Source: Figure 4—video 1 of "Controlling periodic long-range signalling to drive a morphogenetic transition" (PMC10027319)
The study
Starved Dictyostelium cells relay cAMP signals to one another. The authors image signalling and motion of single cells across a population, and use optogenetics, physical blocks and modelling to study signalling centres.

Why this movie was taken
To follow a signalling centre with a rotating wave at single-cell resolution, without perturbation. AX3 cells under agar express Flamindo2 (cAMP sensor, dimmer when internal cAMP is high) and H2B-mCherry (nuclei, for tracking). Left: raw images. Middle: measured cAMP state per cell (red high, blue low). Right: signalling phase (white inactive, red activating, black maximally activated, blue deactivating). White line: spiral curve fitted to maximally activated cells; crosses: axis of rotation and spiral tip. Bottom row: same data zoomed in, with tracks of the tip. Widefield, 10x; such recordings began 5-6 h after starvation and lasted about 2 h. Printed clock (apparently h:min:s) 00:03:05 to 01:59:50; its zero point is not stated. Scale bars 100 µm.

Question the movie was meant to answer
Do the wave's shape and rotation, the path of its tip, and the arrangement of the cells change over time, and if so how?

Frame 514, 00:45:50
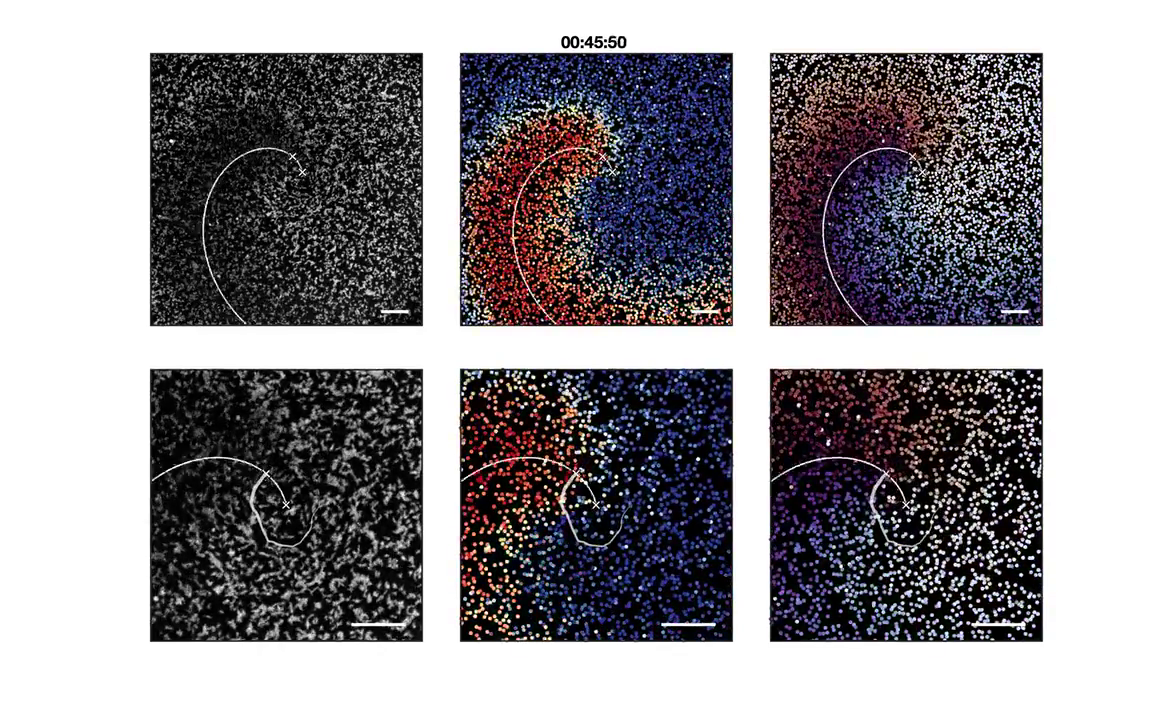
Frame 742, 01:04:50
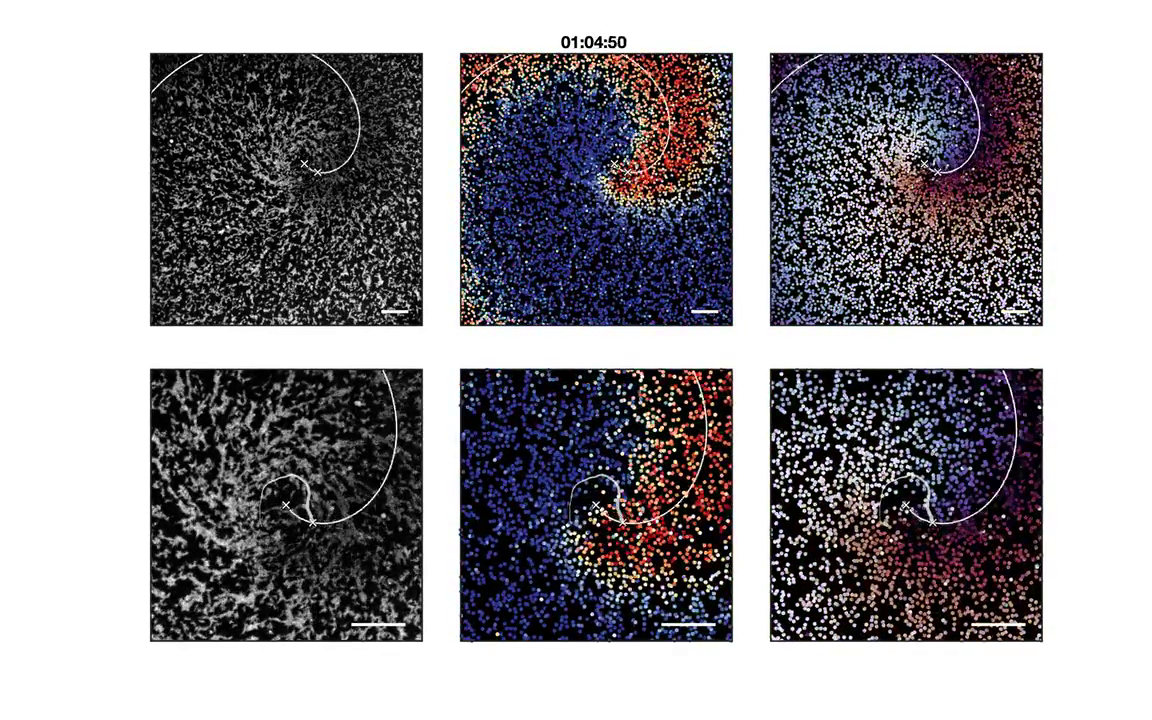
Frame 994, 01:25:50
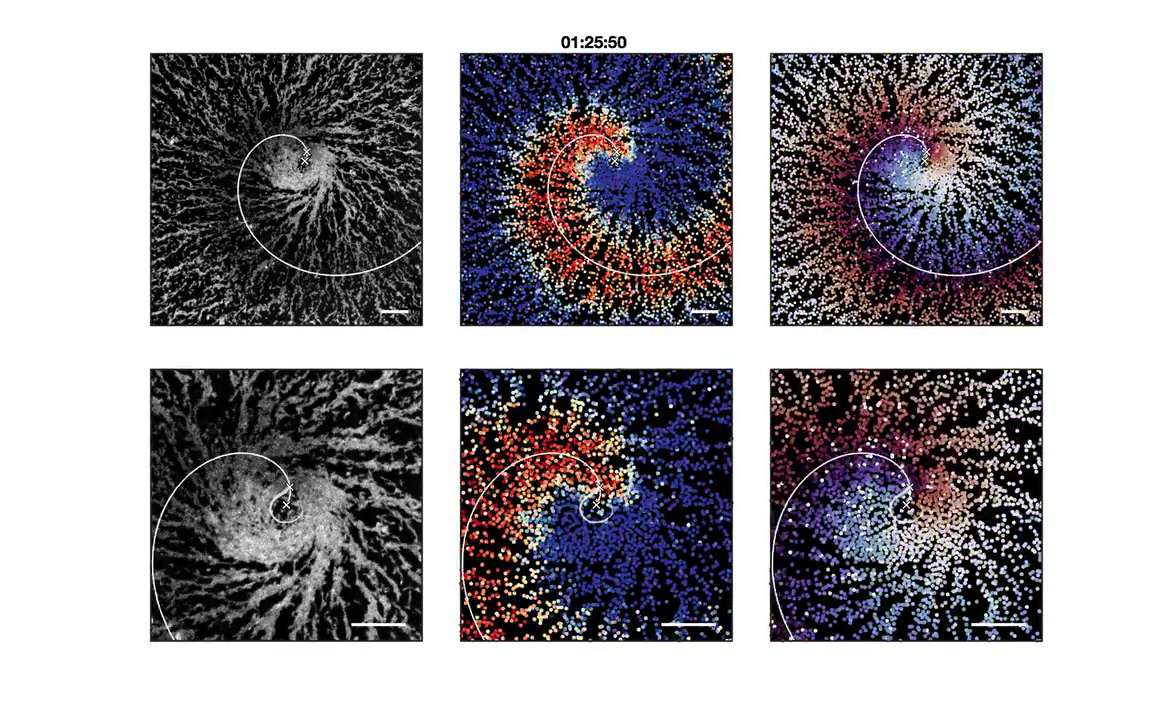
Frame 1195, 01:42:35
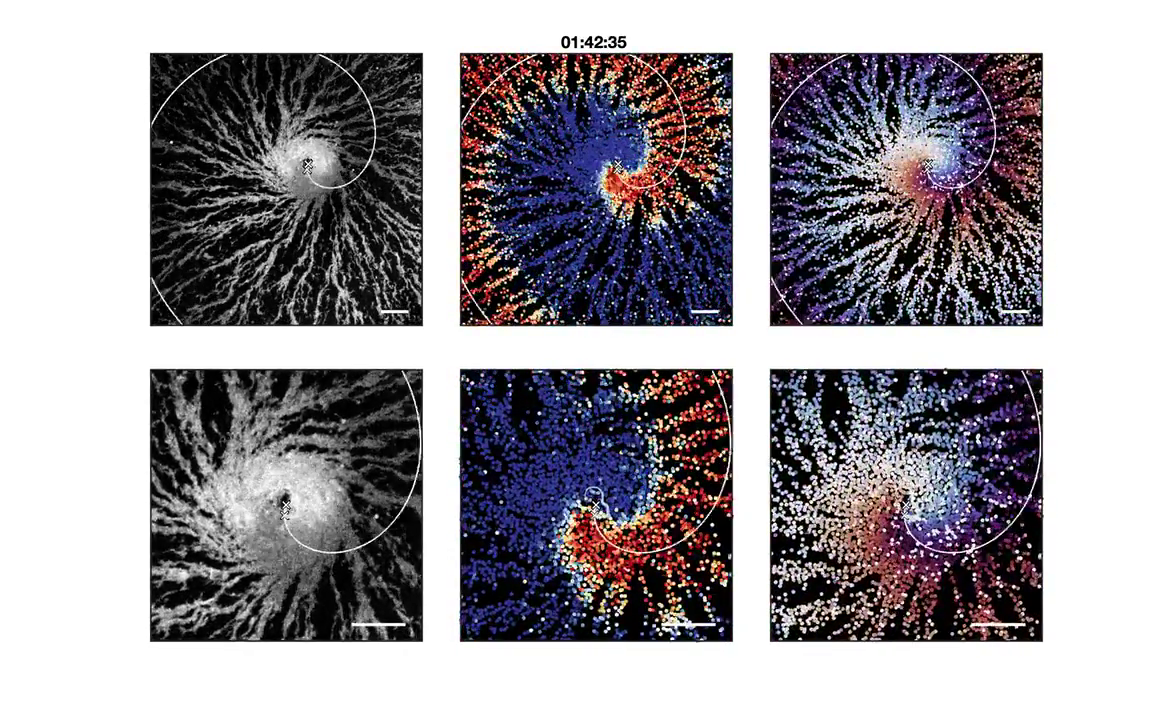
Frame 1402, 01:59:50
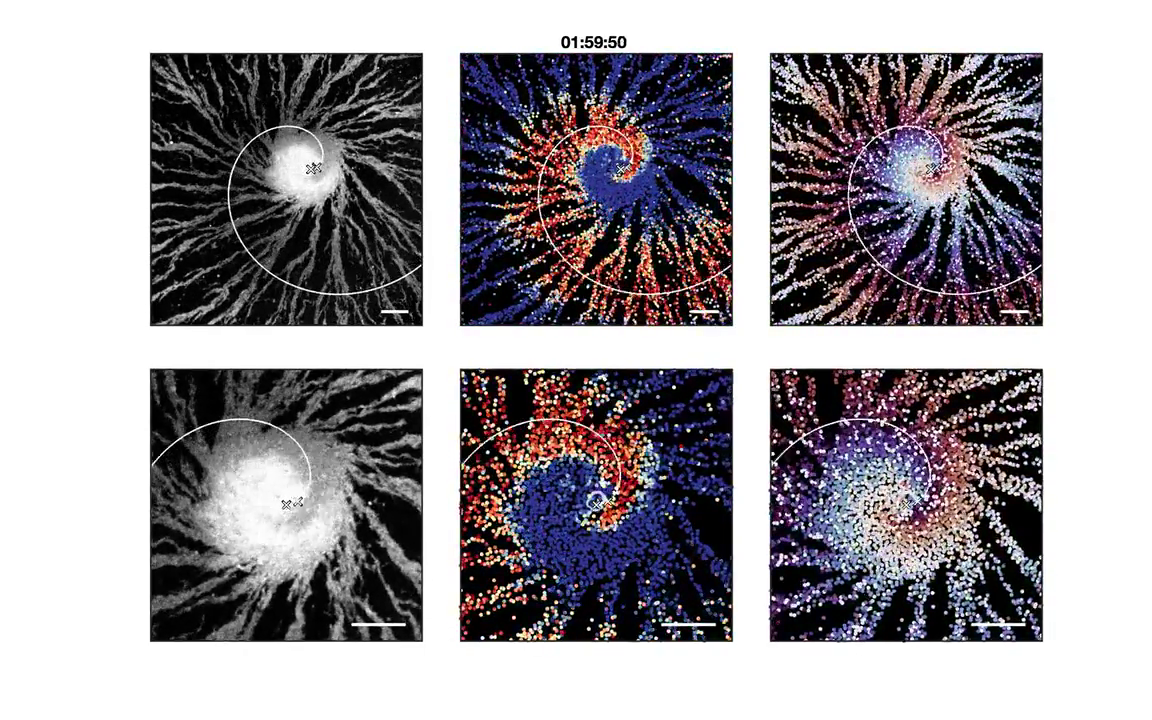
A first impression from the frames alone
Circulation seems to switch from a free core to a hole-anchored circuit and back to a free core. Frames: early on, the tip circles a region full of weakly responding cells. From about 01:29 to 01:50 the axis lies in a small cell-free hole and the tip loop traces its rim. By about 01:53 the hole is no longer visible, yet rotation continues. Earlier measurements put the plateau and slight slowing of the period (3.6-3.8, then 3.9 min) while the hole is present, and the renewed quickening to about 3.5 min around its loss. Inference: the hole could set a minimum path while it lasts, as circulation round an obstacle does in heart tissue, and its closure could release that limit.

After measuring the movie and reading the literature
Closing central hole does not time wave rotation
In gathering slime-mould cells a rotating chemical wave circles a small gap that slowly closes, but across three recordings the time per turn does not consistently follow the gap's size or its closure.

Starving Dictyostelium cells gather around a rotating cAMP wave. The first reader proposed that the wave first turns freely, is then held by a cell-free hole that sets a minimum path, and is released when the hole closes. The decisive tests came out against this: the sequence appears in 1 of 3 aggregates, and even there period does not follow hole size. No test here manipulates a natural hole, so the cause of the period changes stays open.

What is seen is real. The hole is the lumen of a ring of cells, present by about 01:10. It shrinks from roughly 31 um equivalent radius to nothing at about 01:50-01:52. Three disjoint rings of cells agree that a turn takes about 3.65 min at 78-88 min, 3.9 at 101-108 and 3.5-3.7 at 112-119.

If the rim set the turn time, the period should fall with the perimeter. It does until 85 min (4 turns), then rises while the hole goes on shrinking (7 turns, rank correlation -0.86 or -0.64 by start phase). The tip loop levels at 20-24 um while the hole closes and hardly changes at closure.

The repeats close at different times. Video 2 closes at 81-84 min with no step, and later slows. Video 3 falls below the hole threshold at about 102-104 min with a flat period, and quickens some 8 min later. Around one fixed agarose block, which cannot close, the period still falls from 5.1 to 3.6 min. Some evidence leans the other way: period and hole fall together in video 2 (4 turns), and the paper's larger blocks do turn more slowly. A large obstacle can matter; these small holes are not shown to.

The source paper holds most of this. It shows the dark centre, the density dip, ring contraction, the period bump and a matching dip in fitted excitability, and pinning to a hole or block. Its model ring also contracts without a change of period. Rim tracing is probably partly built in, since the tip is the mean of five activated cells; that step is inference.

Left over is a small lead. In 2 of 3 aggregates late quickening is strongest near the filling core, but the third disagrees, there is no common filling threshold, and the recordings end soon after. Widefield images cannot show whether a cavity persists at depth. I score it low: an ordinary shrinking lumen, with an anchoring-and-release account that fails its own test.

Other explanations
1. Hole-limited circuit released on closure (the finding): about 7%. For: in the main movie most of the fall from 3.8 to 3.6 min lies within a few minutes of closure, and large blocks slow rotation (Figures 8C, 9C). Against: 1 of 3 aggregates shows the sequence; period rises while the perimeter shrinks; the tip loop is unchanged by closure.
2. Rim tracing partly imposed by the measurement: about 60% as a contributor, not exclusive. The tip is the mean of five maximally activated cells near the singularity, so it seldom lies in a cell-free area, and a loop of a few cell diameters is poorly resolved. Inferred; cell tables were not available.
3. Filling of the core changes signalling and quickens rotation: about 12%. For: late quickening in 2 of 3 aggregates, with inner rings faster (3.46/3.59/3.69 and 3.47/3.58/3.67). Against: 1 of 3 has no step, and in video 3 the step (3.74 to 3.55, or 3.85 to 3.60) comes at brightness 0.86-0.91, before 0.95 is reached at 115.6 min, whereas in the main movie it comes at 0.93-1.04: no common threshold.
4. Field-wide change unrelated to the core: about 20%. For: a temporary late rise of period is plotted for one spiral-arm recording away from a core (grey triangles, Figure 5B). Against: inner rings change most in the main movie.
5. Hole hidden by overlying cells: not excluded. Display saturation alone does not erase it (5-8% of ring pixels at 108-112 min); a later aggregate has few cells at its centre.

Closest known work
PMC10027319 (opened, the source; nearest): same aggregates, ring contraction and collapse, and pinning to a hole or block that sets tip radius. Differs: its obstacle is artificial and permanent; it concludes that radius is a consequence, not the driver, of rotation rate. What is left: the natural closing lumen tested turn by turn, a negative result.
PMC4938087 (opened, passages): wave period lengthens when F-actin or adhesion is disturbed; no hole or closure.
PMC9411171 (opening of abstract only): simulated spiral with a circular obstacle; not a shrinking lumen.
PMC4764807 (opening of abstract only): pinned scroll waves in a cardiac model, removed by electric fields.
PMC6478855 (opening of abstract only): cAMP waves persist in mounds; core not described in the part seen.
Siegert and Weijer 1989 and 1995 (larger core with caffeine; multi-armed mound spirals) are known to me here only through the source's citations.

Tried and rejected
The first automatic tip search in the main movie gave false matches after about 98 min; it was repeated with a radius limit, which caps values at 34 um after 100 min, so late radii rest on that limit plus inspection. The 12-25 px ring lost turns (23.3 instead of 27.8) and was dropped. Frame-wise correlations (+0.93, then -0.80) used overlapping one-turn windows; replaced by single turns, which are weaker but keep the sign. My earlier statement that the step comes at brightness 0.95-1.0 in both movies was wrong for video 3 and is corrected. Hole areas before about 69 min, and video 3 at 57-69 min, are gaps between scattered cells and were not used. No repeated kept frames. Five literature searches found no open paper on a naturally closing Dictyostelium core.

